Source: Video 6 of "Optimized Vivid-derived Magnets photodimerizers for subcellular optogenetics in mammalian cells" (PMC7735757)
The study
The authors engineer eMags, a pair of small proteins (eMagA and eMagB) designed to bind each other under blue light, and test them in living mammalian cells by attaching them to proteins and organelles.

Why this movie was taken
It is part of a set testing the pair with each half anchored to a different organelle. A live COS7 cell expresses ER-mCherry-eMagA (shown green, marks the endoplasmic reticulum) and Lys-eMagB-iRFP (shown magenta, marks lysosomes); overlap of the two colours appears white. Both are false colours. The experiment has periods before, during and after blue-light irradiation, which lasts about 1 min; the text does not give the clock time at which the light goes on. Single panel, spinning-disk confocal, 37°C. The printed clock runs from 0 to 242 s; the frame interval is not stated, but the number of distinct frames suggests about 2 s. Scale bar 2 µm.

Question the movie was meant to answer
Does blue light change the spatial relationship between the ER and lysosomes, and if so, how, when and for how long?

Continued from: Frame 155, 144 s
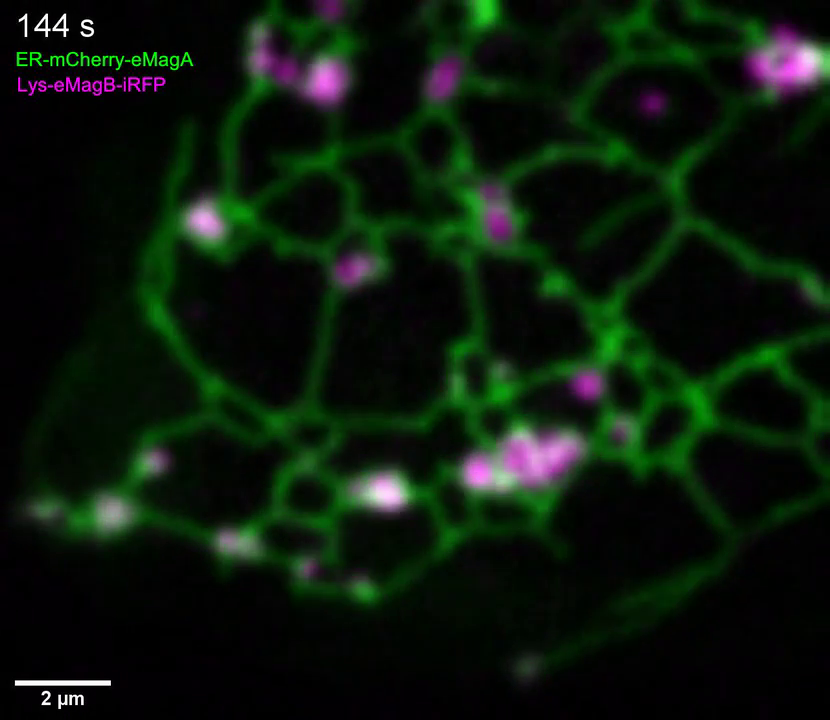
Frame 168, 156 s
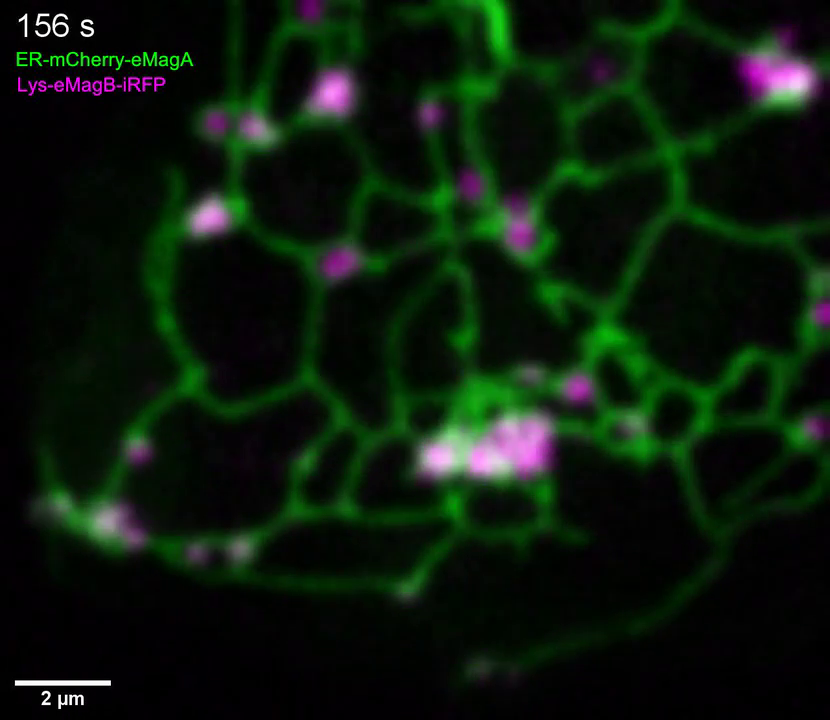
Fast release is ending about 30 s after the light marker disappeared: mCherry over lysosomes levels off near 1.75 times the tubule level, with weaker contacts loosened and the strongest persisting. The lysosome beside the left ER patch loses its distinct ER-mCherry-eMagA cap by 154-156 s, but mCherry over it falls only from about 2.3 to 2.0, so it is still ER-positive. Another runs down to the central node by 150 s, stretches, then resolves by 156 s into two lysosomes with little ER overlap. These suit dark dissociation of eMag pairs, but weak contacts also failed under light.

The detached piece moves more than 1 µm back to the lower cluster, mostly between 146 and 150 s, still ER-positive. An ER bridge occupies the gap at 152-154 s before they close together. Motors, ER pulling or both could drive this. The cluster's mean overlap rises again from about 2.1 to 2.4 as this ER-rich piece rejoins and dense ER gathers above, so the rise needs no new binding, though that ER may trap overlap after the tethers part.

A fine tubule divides a large polygon from 154 s, so ER remodelling continues regardless of light.

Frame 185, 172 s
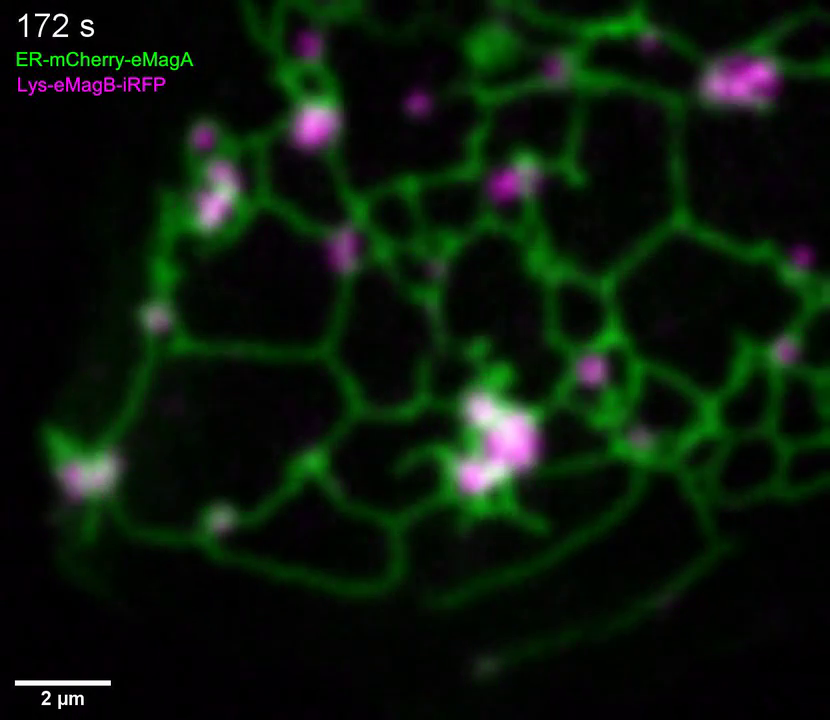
Release now looks clearest at the upper-right clump, about 45 s after the light marker disappeared. Its ER-rich end shrinks from 158 to 164 s, leaving mainly lysosome signal with small ER-positive patches through 172 s. This fits eMag pairs parting without replacement, although the clump also turns.

The lower cluster holds on. It compacts by 168 s and swings upright by 172 s, keeping strong ER-mCherry-eMagA overlap at both ends while short ER arms radiate from it. The dense ER above has shrunk, so my suggestion that it traps the overlap weakens. Remaining pairs, native contacts or mCherry inside lysosomes could each explain the persistence.

Small lysosomes still run freely: one probably leaves the cluster's vicinity at 164 s and covers nearly 3 µm by 168 s, then slows beside a tubule. At upper left, an ER-positive lysosome joins its neighbour by 172 s, so local overlap can rise in the dark through traffic alone. ER tubules meanwhile slide and merge, redrawing the central polygons.

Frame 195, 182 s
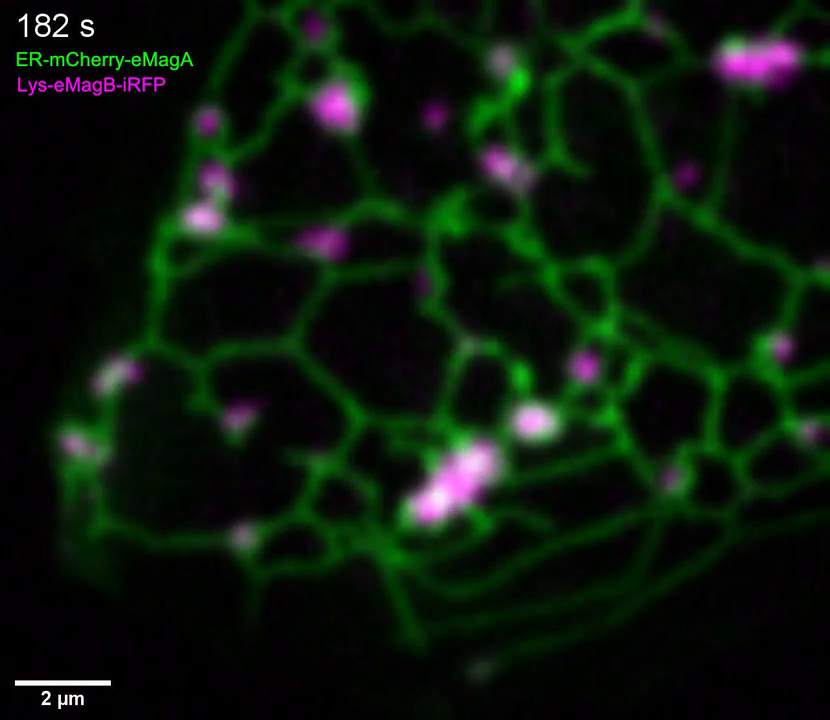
The strongest ER-lysosome contacts still persist nearly a minute after the light marker disappeared, even as the lysosomes they join come apart. The lower cluster straightens into a rod by 178 s, pinches at 180 s, and by 182 s has shed its upper lysosome. That piece keeps strong ER-mCherry-eMagA overlap and meets an ER tubule, while the rest loses most of its radiating ER arms but stays ER-positive. The light-driven gain across the field has been fading with a time constant of roughly half a minute, so few of those pairs should survive. The cluster's overlap is about 2.5 times the tubule level, against 3.0 in light and 2.0 just before, so most of it probably reflects native contacts or mCherry inside lysosomes, with crowded ER or surviving pairs adding the rest.

From the left edge, a lysosome enters a large polygon with an ER cap, ending near the tip of a short ER branch, so ER and lysosomes can travel together without new photobinding. The upper-right clump stays ER-poor through its turning, strengthening the case for release there. The central-polygon lysosome sits in a narrow gap between tubules, where ER overlaps it unevenly. Fine ER tubules fan out toward the lower periphery from 180 s, by growth or by entering focus.

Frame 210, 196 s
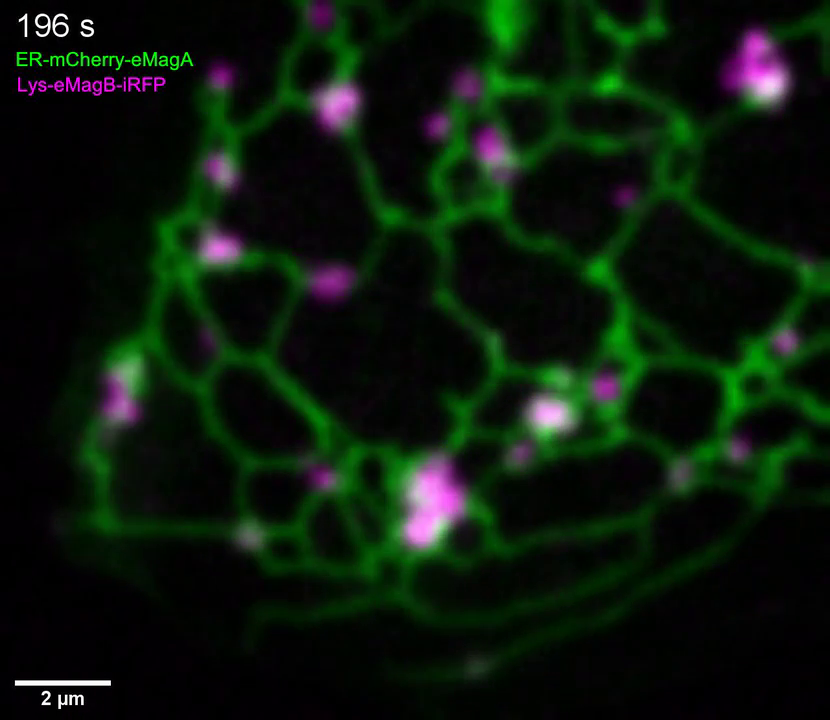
Without blue light for about 70 s, the ER and lysosomes still pull on each other, so contacts that need no new eMag binding appear able to shape the network. The ER-capped lysosome in the large left polygon travels about 2 µm to the junction left of the lower cluster by 186 s. Its cap largely disappears, but an ER tubule now spans the path from the short branch it had met. The lysosome probably drew that branch across and ER fusion joined it, although independent ER growth could do the same. mCherry overlap returns at the junction from 188 s.

At the upper-right clump, ER signal concentrates at one end from 188 s and is strong there by 196 s, after the clump turns upright. Averaged over the whole clump, mCherry is still only about 1.4 times the tubule level, against 1.9 under light, so much of its gain is released and what remains is a one-sided patch like the one it had before light.

The lower cluster compacts, and its shed lysosome stays apart; both keep strong overlap, again favouring native contacts or mCherry inside lysosomes.

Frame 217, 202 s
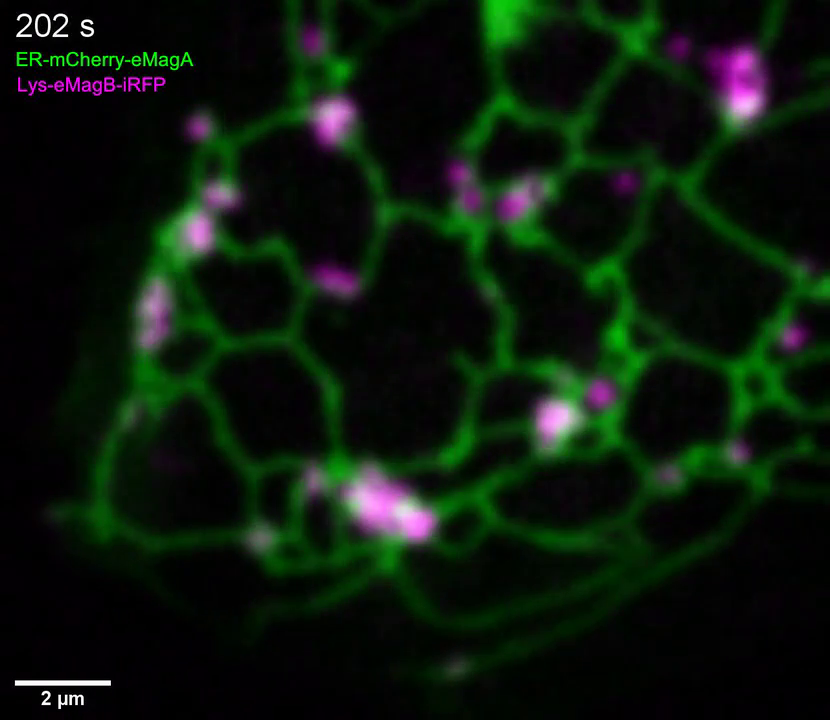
The ER-lysosome contacts that remain are being carried through fast rearrangements, about 75 s after the light marker disappeared. Between 196 and 198 s the lower cluster swings from upright to diagonal without losing its overlap. A dense ER node now meets its upper end, and the tubule leading there straightens, so motor pull on the cluster is probably reaching the ER through surviving contacts.

At the left cell edge, a lysosome moves about 1.5-2 µm, mostly in the first 2 s, with ER-mCherry-eMagA ahead of it at 196 s and overlapping it by 200 s. Overlap returning as it slows suggests sequential exposure of one moving object. The ER cap I described on the lysosome crossing the left polygon at 182 s may therefore have been a timing offset.

The upper-right clump keeps its ER-rich end as it turns, but its average mCherry falls to about 1.1 times the tubule level, the value it had before light. Release there therefore looks complete, and the one-sided patch belongs to its baseline. The cell still holds both strongly and weakly associated lysosomes.

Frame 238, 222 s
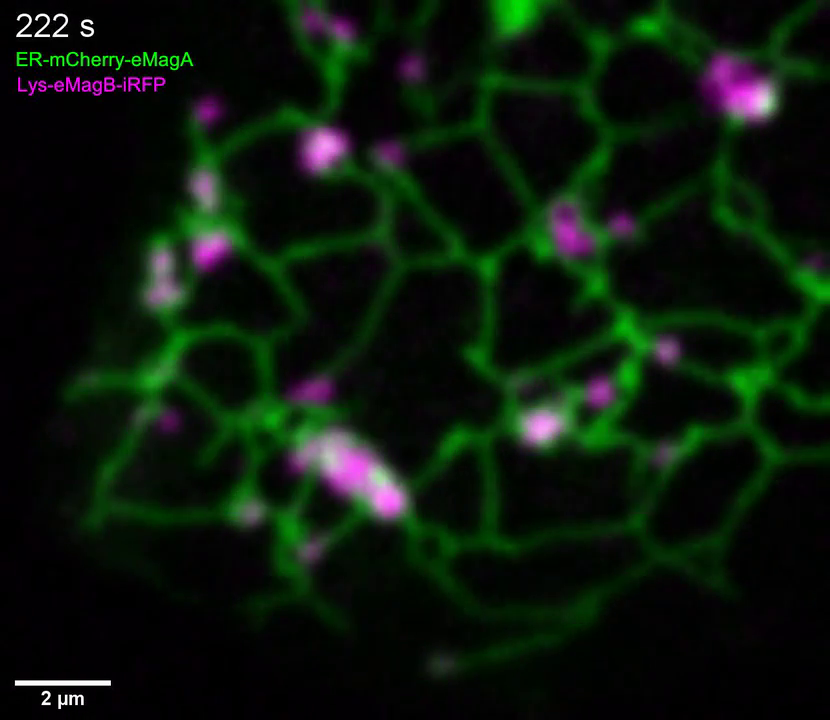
The clearest event is a lysosome apparently pulling out new ER about 90 s after the light marker vanished, so this coupling needs no fresh eMag binding. An elongated, ER-poor lysosome crosses the large polygon and reaches the ER near the central node by 208-210 s. From 212 s what is probably the same lysosome runs back toward the lower cluster, at nearly 0.9 µm/s by 214 s, with a thin tubule from the upper junction to its trailing end. The tubule lengthens as it advances, and at 222 s the lysosome arrives above the cluster with the tubule still behind it. In neurons, ER tubules hitchhike on moving lysosomes, which requires Arl8b and SKIP (PMC8302662), and the lack of a rim here fits such a small contact. This supports my suggestion that a lysosome drew out the branch at left.

ER arms above the cluster meanwhile detach and regroup. The cluster and its shed piece keep strong overlap, and the upper-right clump keeps only its one-sided patch, while one left-edge lysosome loses some overlap. Across the field, mCherry over lysosomes is now about 1.6 times the tubule level, still a little above its value before light.

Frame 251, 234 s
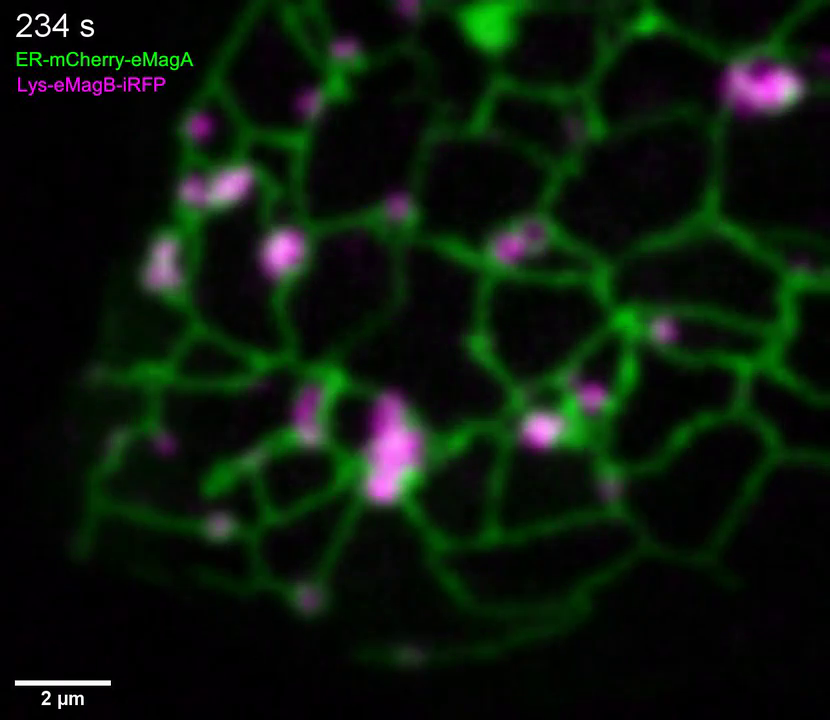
The strand behind the lysosome now behaves like real ER: it stays after the lysosome leaves, about 110 s after the light marker disappeared. The lysosome rests above the lower cluster through 228 s and picks up ER-mCherry-eMagA where the tubule ends at 230-232 s. By 234 s it has moved down along a neighbouring ER arm, while the tubule still spans the polygon and meets a bright ER junction. ER fusion probably anchored its tip, so lysosome traffic appears able to add a lasting link to the network, though growth along the same path remains possible.

After 228 s, the large ER-positive lysosome at upper left travels about 2 µm down with its overlap, and the tubules around it are redrawn. The lower cluster swings upright and its upper end becomes ER-poor by 234 s, but turning could explain that.

The left-edge loss I noted at 222 s reverses by 224 s, so it was not release. Overlap across the field stays near 1.6 times the tubule level, so little more is being released.

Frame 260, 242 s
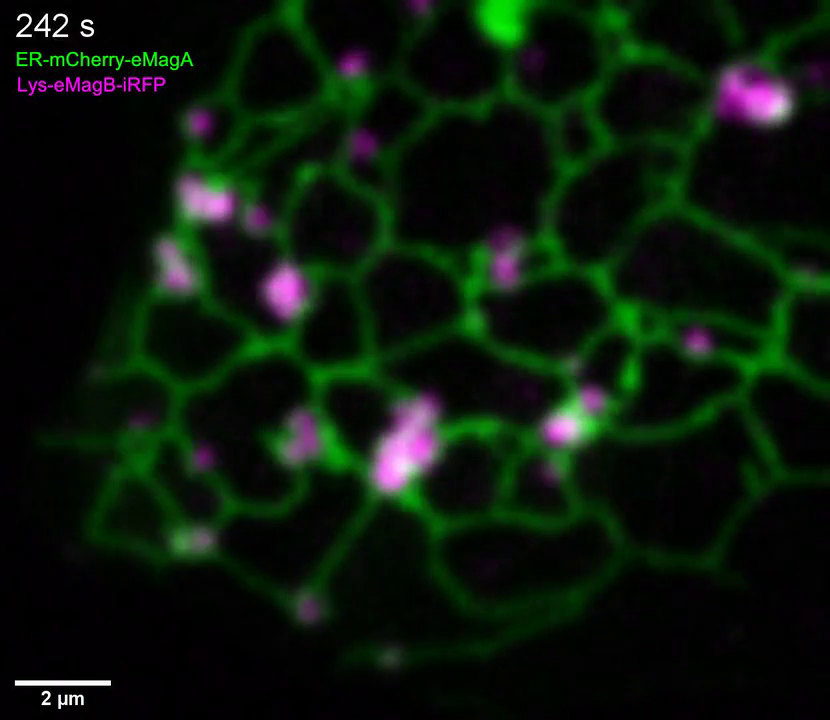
The ER is still making junctions almost two minutes after the light marker disappeared, and at least one needs no visible lysosome at its tip. By 240 s a tubule has crossed the polygon above the lower cluster, joining the node on its right to the ER on its left; it remains at 242 s. Tubule growth or sliding followed by fusion probably made it, so ER remodelling here cannot be credited to lysosome traffic alone. The strand left by the earlier lysosome also persists, supporting a real link.

The lower cluster regains ER-mCherry-eMagA at its upper end by 236 s as it tilts, so the ER-poor end at 234 s was turning, not release. A small lysosome moves nearly 2 µm up a tubule after 236 s, overlapping ER only transiently.

The cell ends much nearer its starting state than its lit one, with strong and weak contacts together. mCherry over lysosomes is about 1.7 times the tubule level, against 1.3 just before light and 2.3 under it. Blue light therefore produced a cell-wide and largely reversible gain of ER on lysosomes. The residue could be surviving tethers, ER material left with lysosomes, or lysosomes now crowded among tubules.

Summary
This COS7 cell's ER remodels continually by tubule sliding, growth and probably fusion, while motors probably carry lysosomes through it, with bursts near 0.9 µm/s. Before light (0-62 s), contacts are uneven: mCherry over lysosomes averages 1.2-1.3 times the tubule level, and almost half of lysosomes are ER-poor. With the light marker on (64-122 s), ER-mCherry-eMagA gathers on lysosomes across the whole field, reaching about 2.3 within 20 s and holding, with only 2-7% of lysosomes ER-poor from 90 to 118 s. Tubule brightness does not change, as expected if eMagA and eMagB bind where the membranes meet. Contacts survive lysosome runs and the cluster's split at 106 s, and transport is not clearly slowed. After the marker disappears (by 124 s), overlap falls to about 1.75 by 150 s and 1.6-1.7 by 242 s, while traffic and ER remodelling continue.

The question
Yes. Blue light increases ER-lysosome association, starting in the first marked frame (1.3 to 1.7 in one 2 s step at 64 s) and rising with a time constant near 7 s; comparing 60, 94 and 150 s shows it best. It lasts as long as the light and then decays with a time constant of roughly 33 s, approximate because the recording probably skips time at 120-122 s. The upper-right clump shows it in one object: about 1.0 before light, 1.9 in it, 1.1 by 200 s. About a third of the mean gain remains at 242 s. Displacing one channel against the other gives no such change, so crowded signal alone does not explain it. A companion movie pairing ER with mitochondria rises and partly falls in the same way. Strong overlap before light, turning and probable sequential channel exposure still blur single lysosomes, and a binding-dead eMag control in many cells would show how much of the residue is tethering.

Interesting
1. A lysosome appears to draw out an ER tubule at 214-222 s, in the dark, and the strand outlasts its departure at 234 s. Lysosome traffic may add links to the network; in neurons ER tubules hitchhike on lysosomes through Arl8b and SKIP (PMC8302662). Moderately sure; independent growth could look the same. Test: faster simultaneous imaging, with kinesin-1 or Arl8 depletion and native-tether knockdown.

2. Capture is nearly general but graded. The central-polygon lysosome never gains a bright rim, yet ER over it rises from about 0.5 to 1.3-1.5 times the tubule level in light and falls to 0.7-0.9 at 136-152 s. Fairly sure of the gain and loss, unsure why it is weak: it may carry little eMagB or touch ER above or below it. Test: relate eMagB level and lysosome maturity to captured ER, with super-resolution or electron microscopy.

3. Overlap before light is often one-sided, as on the upper-right clump at 0 s, and is one-sided there again at 242 s, after the light-driven gain has gone. This could mark a stable native contact zone or an ER-phagy lysosome carrying mCherry. The pattern is clear, its cause unknown. Test: acid-quenched ER reporters, lysosomal protease or ER-phagy receptor loss, and contact-site markers.

